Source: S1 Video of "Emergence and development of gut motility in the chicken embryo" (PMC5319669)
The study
The authors dissect the gut from chicken embryos between embryonic days 5 and 9 (E5 to E9), keep it alive outside the embryo, and film it by time-lapse to describe whether, where and how each segment moves as it develops.

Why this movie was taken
It is the high-magnification view that goes with the figure explaining how gut movement is analysed. It shows a piece of E8 jejunum; no drug treatment is mentioned. There is one panel, in greyscale transmitted light, with no fluorescent marker. In the matching figure the authors label the outer layer of the gut as the smooth muscle and myenteric plexus region, and the central part as the mucosa, epithelium and lumen region. For E7 to E9 guts the general method is to lay the gut on a porous membrane wetted from below with culture medium, at 37.5°C; that this close-up used the same mount is likely but not stated. Which end is anterior is not stated. Frames are 4 s apart, and the printed clock runs from 00:00 to 22:00 min:sec. Scale bar 100 µm.

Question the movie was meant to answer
Does the gut wall change shape over time, and if so, what form do the changes take, and how do the outer and central layers each behave?

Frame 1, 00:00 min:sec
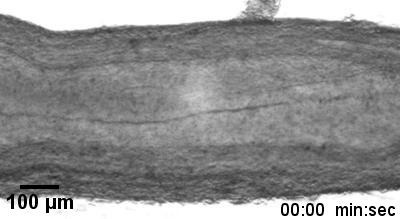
This E8 jejunum is a young muscular tube. Its darker outer layer, about 90-150 µm thick along each flank, holds the smooth muscle and the myenteric plexus, where crest-derived neurons and glia are assembling. The paler core is mucosa and epithelium around a lumen that is probably still a narrow slit, since the thin dark lines running lengthwise look like apposed or folded epithelial surfaces.

In other work on the chick gut, the circular muscle layer is laid down along the intestine by about E6.5, while the longitudinal layer is still barely distinguishable at E12.5 (PMC12680748), so circular muscle should do the work here. Calcium entry makes the muscle cells shorten, and excitation spreads between neighbours, so a ring of constriction travels along the tube. These early waves are reported to be independent of neural input (PMC8206791). The movie tests whether this wall deforms rhythmically, and whether the core is squeezed passively as the outer layer contracts.

At this moment the segment is roughly 450 µm wide, with nearly parallel flanks and no deep constricting ring. Near one end, one flank dips inward, the inner border of the opposite muscle layer bulges in beside it, and the core narrows by about 15%. That looks more like a weak or fading contraction than a mere bend, because both sides move in, but only movement can decide. The tuft on the outer surface is probably a mesentery remnant.

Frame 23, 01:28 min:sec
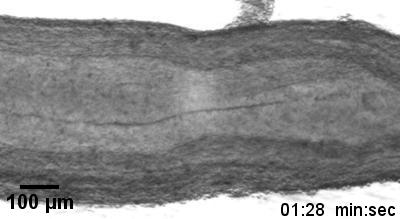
Rings of smooth muscle contraction are travelling along this gut one after another, all in the same direction. The inward dip at the start, left open earlier, was one of them, and it moved out of view within about 30 s. A second ring entered from the opposite end, passed the tuft and now sits mid-segment, having moved about 6-7 µm/s. Behind it the wall rounds out again, and the wall at the entry end is already dipping inward, probably a third ring about 75 s after the second.

Both flanks indent together, which fits circular muscle shortening. At the ring the core narrows by roughly a quarter while the outer layer stays as thick or thickens slightly, so the core is probably squeezed passively. Specks in the core shift lengthwise by only about 15-30 µm while the ring covers some 350 µm: the contraction travels, and the tissue is merely nudged aside. This probably reflects excitation spreading between muscle cells, though the movie cannot exclude neural input. With anterior unknown, propulsion direction cannot be assigned.

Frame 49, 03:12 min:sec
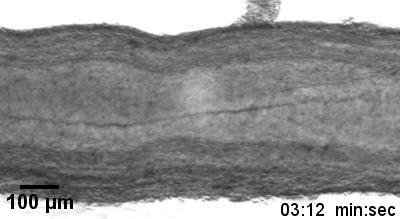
The smooth muscle continues to fire rings of contraction in the same direction, and this segment has just held two at once. The second ring has reached the exit end, where a shallow dip lingers, perhaps because the ring slowed or relaxation is incomplete. The dip at the entry end did become a third ring: it passed the tuft and now lies mid-segment. Both moved at about 5-6 µm/s, stayed roughly 500 µm apart and crossed mid-segment about 85 s apart.

Between rings the wall rounds out again, so each patch of muscle contracts and relaxes before the next wave. That regularity fits repeated excitation from a source beyond the entry end, followed by muscle recovery. At the third ring the core narrows by about a quarter without clear thinning of the outer layer, again fitting passive squeezing. The stationary pale patch is probably optical, since rings pass through it. A fourth ring is not yet clear.

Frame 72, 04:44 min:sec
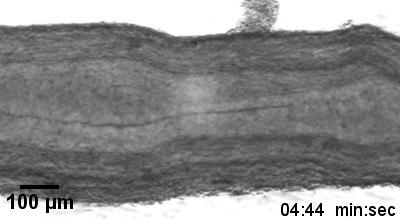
The smooth muscle has now started a contraction inside this segment, instead of receiving one from the entry end. The third ring travelled on at about 5-6 µm/s and left the view. At 04:00 the wall around the tuft was relaxed. By 04:12 it dipped beside the tuft, mainly on that flank, while the entry end stayed round. By 04:28 both flanks were indented and the core there was about 30% narrower, with no clear thinning of the outer layer.

The contraction then widened both ways. By 04:44 a roughly 400 µm stretch is constricted, its two fronts having separated at around 6 µm/s each. Muscle excited locally would spread excitation to resting neighbours on either side, so this fits a shifting myogenic pacemaker, though neural triggering remains possible. The tuft's attachment may be a sensitive spot, but one event cannot show that.

This corrects my suggestion of a single source beyond the entry end. The downturn at that end could be another ring or bending.

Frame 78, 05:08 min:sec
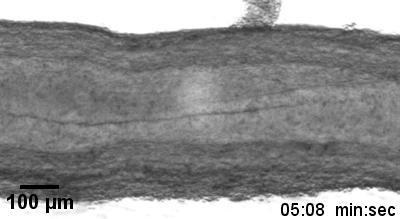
The two contraction fronts have met different fates. The one heading for the exit end travels on as an ordinary ring, covering about 130 µm in 24 s (5-6 µm/s). Behind it the muscle relaxes: both flanks round out around the tuft, and the core there widens by over a fifth from its squeezed state.

Toward the entry end, a rounded stretch of wall still separated the other front from the downturned end at 04:44. It flattened within about 4-8 s, faster than one front moving at 6 µm/s would cross it, and the muscle at the very edge drew in a few seconds before its inner neighbour did. This indicates that a ring arriving from the entry end met the local front, making the earlier downturn at least partly a contraction. Some tilt persists, so bending may also contribute.

No ring then emerges past the tuft, and the entry end begins to relax. This fits mutual annihilation, which is seen in other embryonic chick gut recordings (PMC9465477): each front probably runs into muscle the other has just left refractory. The actual meeting lies near the edge of view, so this remains an inference.

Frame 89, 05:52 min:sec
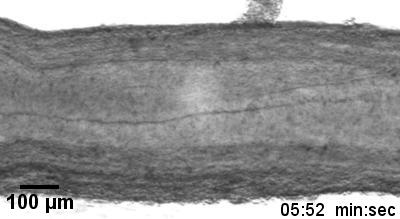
The exit-bound half of the locally started contraction keeps propagating on its own. Its constriction moves about 225 µm in 44 s, roughly 5 µm/s, and nears the exit end at about its original depth. The inner border of the opposite muscle layer bulges into the core in step with it, so both sides are shortening. This fits each patch of muscle re-exciting the next, since a passively spreading disturbance should fade with distance.

Muscle behind the ring relaxes. Where the ring sat at 05:08, the core has widened by about 30% while the outer layer's thickness barely changes. Specks in the core there shift about 25 µm back toward the entry end as the ring leaves, a small rebound beside the wave's own travel, so the squeeze passes through tissue that is only briefly displaced.

The entry end and tuft region stay relaxed. At the usual speed, a ring surviving the 04:44 encounter should have been around the tuft by now; its absence strengthens the annihilation reading, although block at the edge remains possible. No new contraction has started here.

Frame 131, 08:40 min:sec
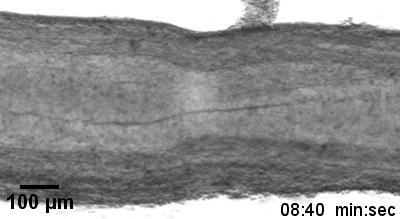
After the local contraction's exit-bound ring left the segment, the smooth muscle fell quiet, then resumed conducting waves in the original direction. By 06:20 the exit end had rounded out, and both flanks stayed relaxed through 06:48. Near 07:16 the entry end began to dip, and by 07:44 both flanks there were indented. That ring passed the tuft around 08:12 and now sits mid-segment, moving about 6-7 µm/s, while the muscle behind it relaxes.

The tuft region conducted this wave without visibly starting another, so it is not a dominant pacemaker, and any block at the entry edge was temporary.

Successive rings had crossed mid-segment about 85 s apart, but this one took about four minutes. Muscle here had earlier recovered within 85 s, so refractoriness alone is an unlikely cause. Probably the upstream source skipped beats or shifted, or waves collided out of view.

The core is about a quarter narrower at the ring while the outer layer keeps its thickness, again fitting passive squeezing.

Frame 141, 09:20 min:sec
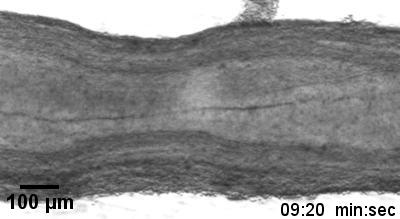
This ring keeps propagating toward the exit end, but a second contraction has probably begun just behind it, so a narrow ring becomes a broad constriction. Its leading edge advanced about 240 µm in 40 s, the usual 6 µm/s. Meanwhile, from about 09:02 on the flank opposite the tuft and 09:10 on the tuft flank, muscle roughly 250 µm to the exit side of the tuft draws in again, only some 20 s after the ring's front crossed it. By 09:20 both flanks are drawn in over roughly 300 µm, and the trailing border has turned back toward the tuft. Slow relaxation could broaden a ring but would not move its rear border backward, so this is probably new excitation, either a local pacemaker or re-excitation of recovering muscle. Muscle right beside the tuft still relaxes and the core there widens.

The squeeze also deepened: mid-constriction the core is nearly 40% narrower than at that site before the ring arrived. The outer layer is not thinned overall, and thickens on the flank opposite the tuft, again fitting active shortening around a passive core.

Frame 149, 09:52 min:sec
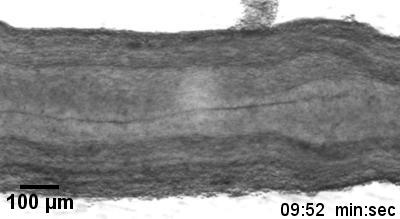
The smooth muscle now has two contraction fronts moving apart, so the contraction behind the ring was a new excitation that spreads both ways. The exit-bound front advanced about 200 µm in 32 s, the usual 6 µm/s. Meanwhile the other front spread back past the tuft at roughly 6-7 µm/s, and muscle that had relaxed there contracted again, narrowing the core beside the tuft by about a quarter at its deepest. The source is perhaps a local pacemaker, or the ring re-exciting recovered muscle behind it. Muscle beside the tuft had about a minute to recover, which explains why it could conduct a second wave.

Between the fronts, the first-squeezed muscle starts to relax: the core there widens by over a fifth, although the wall is still drawn in.

At the entry end, both flanks also dip inward, probably as a new ring arrives. Only about 200 µm of rounded wall separates it from the backward front, setting up the kind of meeting inferred around 04:44.

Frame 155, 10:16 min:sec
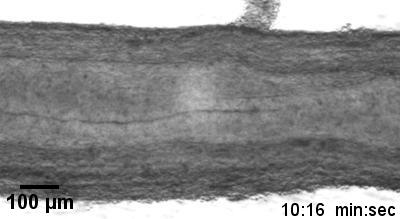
The two contraction fronts met inside the segment, and so far neither has emerged on the other side. At 09:52 rounded muscle still separated them; this narrowed to a smaller hump by 10:00 and was flat by 10:04. Closing roughly 200 µm in 12 s is too fast for one front at 6 µm/s, but near what two converging fronts would achieve. The core there narrows by about 20% at contact and nearly 30% by 10:16, while the outer layer thickens on the tuft flank, fitting active shortening from both sides.

By 10:16 muscle on either side is relaxing: since 09:52 the core has widened by roughly 10% mid-segment and slightly more at the entry end. Only the meeting place remains squeezed. This strengthens the mutual-annihilation reading of 04:44, because both fronts were visible this time. Each probably met muscle just made refractory by the other, though 12 s is a short time to exclude a weak survivor.

The exit-bound front has left, and the wall behind it is rounding out.

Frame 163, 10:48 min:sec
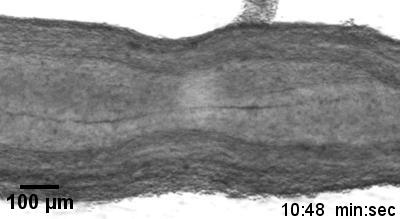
The smooth muscle has started another contraction inside the segment, about 200 µm to the exit side of the tuft. The opposite flank's inner border bulges into the core at 10:28-10:32, and the tuft flank is clearly indented by 10:40. Excitation probably began on one side and spread around the circular muscle, much faster than rings travel lengthwise.

The indentation then widens both ways, narrowing the core by about 25% with no overall thinning of the outer layer. It seems separate from the collision: muscle beside the tuft stays relaxed in between, and the distance is too great for a 6 µm/s survivor. This is almost the same patch that started the contraction behind the ring about 90 s earlier, which favours a temporary local pacemaker, muscle or neural.

The meeting place relaxes, its core widening by nearly a third, and no ring emerges toward the exit, supporting annihilation. The entry end dips again by 10:44, probably a new ring, though a surviving backward front could also be there now.

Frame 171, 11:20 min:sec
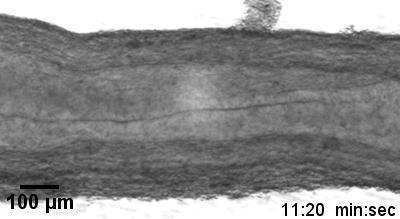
The contraction that began mid-segment has split into two fronts, and one has again run into a ring arriving from the entry end. Its exit-bound half advanced about 200 µm in 32 s, the usual 6 µm/s. There the core is now roughly a quarter narrower while the outer layer keeps its thickness. Behind it, where the contraction began, the muscle relaxes and the core widens by nearly 30%.

The other half swept back past the tuft as the constriction at the entry end crept inward. Its inward movement favours a new ring over a survivor of the 10:04 collision. Relaxed wall between them shrank to a small hump about 110 µm beyond the tuft by 11:16 and flattened by 11:20, with the core there narrowing by about 17%. The entry end is already relaxing.

Mutual annihilation is likely but untested until we see whether either front emerges. The repetition suggests that local starts keep intercepting incoming waves, so this young muscle has competing pacemaker sites, muscle or neural.

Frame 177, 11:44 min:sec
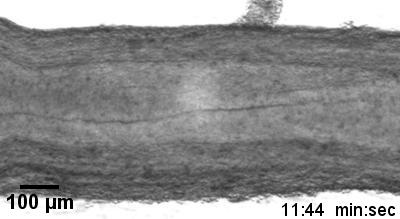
The exit-bound half of the locally started contraction keeps propagating. Both flanks carry the constriction 115-180 µm toward the exit end in 24 s, roughly 5-7 µm/s. The core there is squeezed by about a fifth with little change in outer-layer thickness. Behind it the muscle relaxes, and the core where the ring sat at 11:20 regains about 15%.

The 11:20 meeting has now had a fairer test. At the usual speed, a surviving front should be near the tuft or well into the entry end. Instead both flanks round out in both places and the meeting site itself reopens by about 10%. This supports mutual annihilation, probably because each front met refractory muscle, although a very weak survivor could be missed.

A dark spot in the core beside the ring drifts about 15-20 µm toward the entry end, opposite to the wave. The soft core probably recoils as the squeeze passes, so it moves slightly lengthwise, but far less than the wave. No new contraction has started here.

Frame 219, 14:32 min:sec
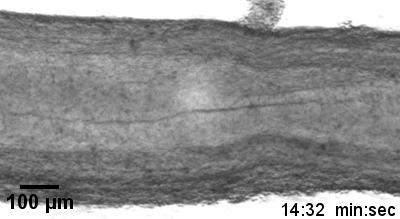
After the last locally started ring left the exit end, the smooth muscle fell quiet and then resumed conducting in the original direction. Both flanks stayed relaxed from 12:12 through 13:08. By 13:36 the entry end was dipping, and between 14:04 and 14:32 that ring advanced about 180 µm to the tuft (roughly 6 µm/s) while muscle behind it relaxed. The core at the ring is about a fifth narrower, with no outer-layer thinning.

The ring crossed the 11:20 meeting site, so whatever stopped those fronts was temporary, as refractoriness would be. The local start site near mid-segment stayed silent, supporting a temporary pacemaker there.

Entry-end contractions had come at about 10:44 and now 13:36, nearly three minutes apart, so upstream firing is irregular or some waves were lost out of view.

Toward the exit, the core has widened by roughly 10% since 12:12, mostly before the ring appeared. Slow relaxation is probably the main cause, perhaps with some core pushed ahead of the squeeze.

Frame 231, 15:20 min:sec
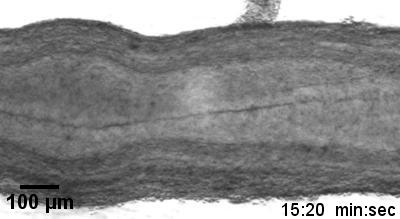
The smooth muscle is now contracting at both ends of a rounded stretch of gut. The entry-end ring passed from the tuft to well past mid-segment, covering about 300 µm in 48 s (about 6 µm/s) without starting a second wave. The core at the ring is over a quarter narrower with no outer-layer thinning, while muscle at the tuft relaxes and its core widens by about a fifth.

Around 15:12 the exit end also began to dip, and by 15:20 both flanks there are drawn in, with the core about 30% narrower. Unlike earlier rings, this contraction lies ahead of the incoming wave, so it probably began at or beyond that end. This suggests another pacemaker site, though its direction of travel is not yet clear.

Between the two, the core is about 5-8% wider than at 14:32, just as both sides tighten. Over the same time, specks in the core near the exit end have moved some 25-35 µm toward the rounded stretch, while those about 300 µm in have hardly moved. That strengthens the idea that squeezed core material is displaced into relaxed gut. If the exit-end contraction spreads inward, the fronts should meet in roughly 20 s, allowing another test of annihilation.

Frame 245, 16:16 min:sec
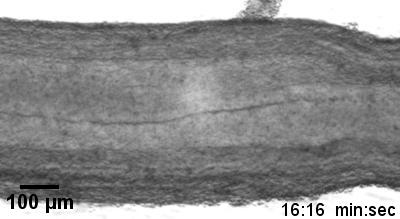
The smooth muscle has just run the clearest collision test so far, with both approaches inside the segment, and neither wave came through. The exit-end contraction moved inward about 50 µm in 8 s, confirming a wave travelling against the original direction, probably from a pacemaker site at or beyond that end. Meanwhile the entry-born ring advanced, and the rounded wall between them shrank by 15:28 and was gone by about 15:36. The core there narrowed by about a quarter, with little change in outer-layer thickness.

A survivor should have reached the exit end or mid-segment by 16:16. Instead muscle relaxes on both sides and the meeting-place core regains about a fifth. This strongly supports mutual annihilation, probably through refractoriness.

Near 15:56 the entry end began dipping again. Both flanks are now indented and the core is about a quarter narrower, so another ring is arriving roughly 140 s after the last.

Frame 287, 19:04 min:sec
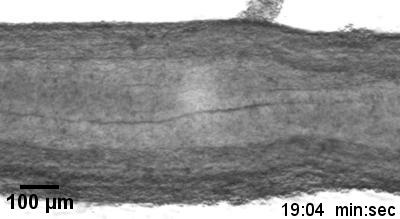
The smooth muscle has returned to conducting single waves in the original direction, with no local start or opposing front visible. One ring crosses the segment without interruption, covering about 800 µm between 16:16 and 18:36 at a nearly constant 5.5-6 µm/s. It is still well formed near the exit end, as expected if each patch of muscle re-excites the next.

The ring passes through the region where the 15:40 fronts disappeared, so that muscle had recovered, consistent with refractoriness. The exit-side source sent no opposing wave into view this time.

As this ring leaves, another dips the entry end at 18:36 and by 19:04 indents both flanks just before the tuft. Entry-end contractions have now come about 140 s apart twice, so the upstream source seems steadier, though slower than the early 85 s rhythm.

Mid-segment at 17:40 the core was about a fifth narrower with similar outer-layer thickness. It then reopened, and specks in the core that the ring had pushed about 20 µm ahead of it moved back by a similar amount once it had passed: the tube deforms reversibly around a passive core.

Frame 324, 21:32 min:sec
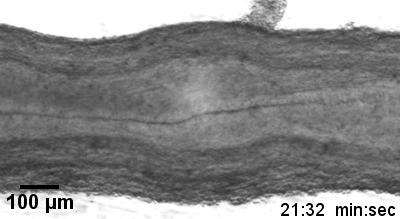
The smooth muscle has held its steadier rhythm, then started a contraction of its own again. The ring just before the tuft at 19:04 crossed the segment at about 5-6 µm/s, the muscle relaxing behind it. Another followed from the entry end at 20:44 and is now around the tuft, roughly 140 s behind its predecessor.

At 21:08 the first ring was nearly out and the wall behind it was rounding out. Within seconds the muscle about 450 µm to the exit side of the tuft drew in again, and by 21:32 a constriction about 250 µm wide has formed there. Both flanks indent and the core is about a quarter narrower, with little outer-layer thinning. The wall at the exit edge is rounded, so a wave arriving from beyond it is less likely than a local pacemaker or re-excitation behind the departing ring.

The ring's front crossed this muscle at about 20:30, so it could fire again within about 45 s. That agrees with the 10-60 s refractory period given for chick embryonic gut muscle (PMC9465477). Refractoriness can still explain annihilation, which happens within seconds. Relaxed wall separates this contraction from the incoming ring, setting up another possible collision.

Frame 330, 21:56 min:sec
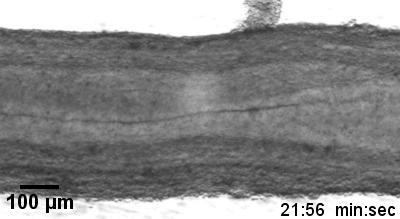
The contraction that began near the exit end has spread both ways, and its backward front has met the incoming ring inside the segment. At 21:32, roughly 280 µm of rounded wall separated them. Both sides closed in on it, and by 21:52 it was nearly flat. That is about 14 µm/s, near the combined speed of two fronts. By 21:56 both flanks dip inward there, and the core is about a quarter narrower with no overall thinning of the outer layer.

The exit-bound half flattens the wall at the exit edge, so this was a source spreading in both directions. Where it began, and beside the tuft, muscle relaxes and the core regains about 20-25%.

Neither front has emerged, but with only seconds since contact and the recording nearly over, annihilation is untested here. It would repeat the earlier collisions: the circular muscle conducts waves from competing pacemaker sites, muscle or neural, and squeezes a largely passive core.

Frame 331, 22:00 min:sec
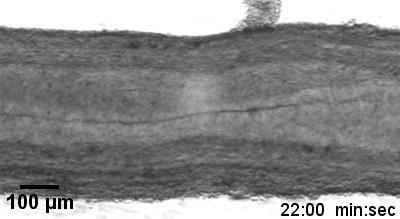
The muscle where the last local contraction began is still relaxing, while the meeting place stays squeezed. On the tuft flank, the outer surface of that local-start region moves out by only 2-4 µm in 4 s. This is small, but it continues the earlier rounding. Lengthwise, the specks in the core stay essentially in place.

Where the fronts met, both flanks remain drawn in and neither front emerges. At about 6 µm/s a survivor would have moved only some 25 µm, so the recording ends before annihilation can be tested here. The earlier collisions remain the evidence for it.

Over the 22 min, the wall changes shape as travelling rings, some arriving from outside the segment and others starting within it and spreading both ways. The outer layer probably drives these rings by circular muscle shortening, while the core is squeezed and reopens largely passively. The movie cannot say whether muscle or nerve sets the pace; myogenic spread remains the simpler reading at this age.

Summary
The outer layer of this E8 jejunum carries rings of contraction along the tube, probably by circular muscle cells shortening as excitation spreads between neighbours. Most rings entered from the end nearer the tuft and travelled at about 5-7 µm/s, with the wall rounding out behind them. Early rings crossed mid-segment about 85 s apart. At about 04:12 a contraction began beside the tuft and spread both ways. Quiet spells followed, including 06:20-06:48 and 12:12-13:08, each ending with a new ring from the entry end.

Local contractions that spread both ways also arose twice at nearly the same mid-segment patch (about 09:05, just behind a passing ring, and 10:30) and near the exit end (about 21:12, again behind a ring); another came from at or beyond the exit end (15:12). Opposing waves met at about 10:02, 11:16 and 15:32 without a visible survivor, and probably at 04:46 near the edge of view; the 21:50 meeting came too late to judge. Later entry-end rings came about 140 s apart. Work on other embryonic chick guts supports myogenic waves (PMC8206791, PMC9465477), but this movie cannot separate muscle from nerve as pacemaker.

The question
The movie clearly shows that the wall changes shape: it forms travelling, reversible rings. Both flanks are drawn in at 10:48, and at 15:20 two constrictions flank a rounded stretch. Compared with 05:52, the 10:48 frame shows mid-segment muscle going from relaxed to contracted.

The layers' roles are answered partly. At a ring the core narrows by about 20-30%, and nearly 40% at 09:20, while the outer layer keeps its thickness or thickens, then both recover. Core specks are pushed roughly 15-30 µm lengthwise, ahead of a ring and then back, while the ring itself crosses about a millimetre. This fits an active outer layer squeezing a passive core, but without force or calcium measurements that division of labour is inferred. Anterior is unknown, so gut polarity cannot be assigned.

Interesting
1. Opposing waves disappear when they meet, probably because each runs into muscle the other has left refractory. Confidence is high for 15:32 and 11:16, and moderate for 10:02 and 04:46, where a weak survivor or block at the edge is harder to exclude. Annihilation is reported in other chick gut recordings (PMC9465477). Calcium imaging with paired stimulation at varied delays would test the refractory explanation.

2. Start sites shift, so several patches may be able to pace the gut, as reported for E8 midgut, where origins are scattered (PMC8874353). Two local starts came about 20 and 45 s after a ring's front had crossed the same muscle, so a passing ring may also re-excite recovering muscle. The local starts are well supported; their cause is not. Longer calcium recordings, with and without tetrodotoxin, would separate fixed from wandering sites and show whether nerve spikes are needed. Cutting the segment free would test whether it can pace itself.

3. The core widened by about 5-8% between two constrictions at 15:20, while core specks near the exit end moved 25-35 µm toward that stretch, so squeezed material probably moves into relaxed gut. Confidence is moderate, since slow muscle relaxation also widens it. Tracking beads or labelled cells through the depth of the core would show how much material moves, and whether it returns each time.

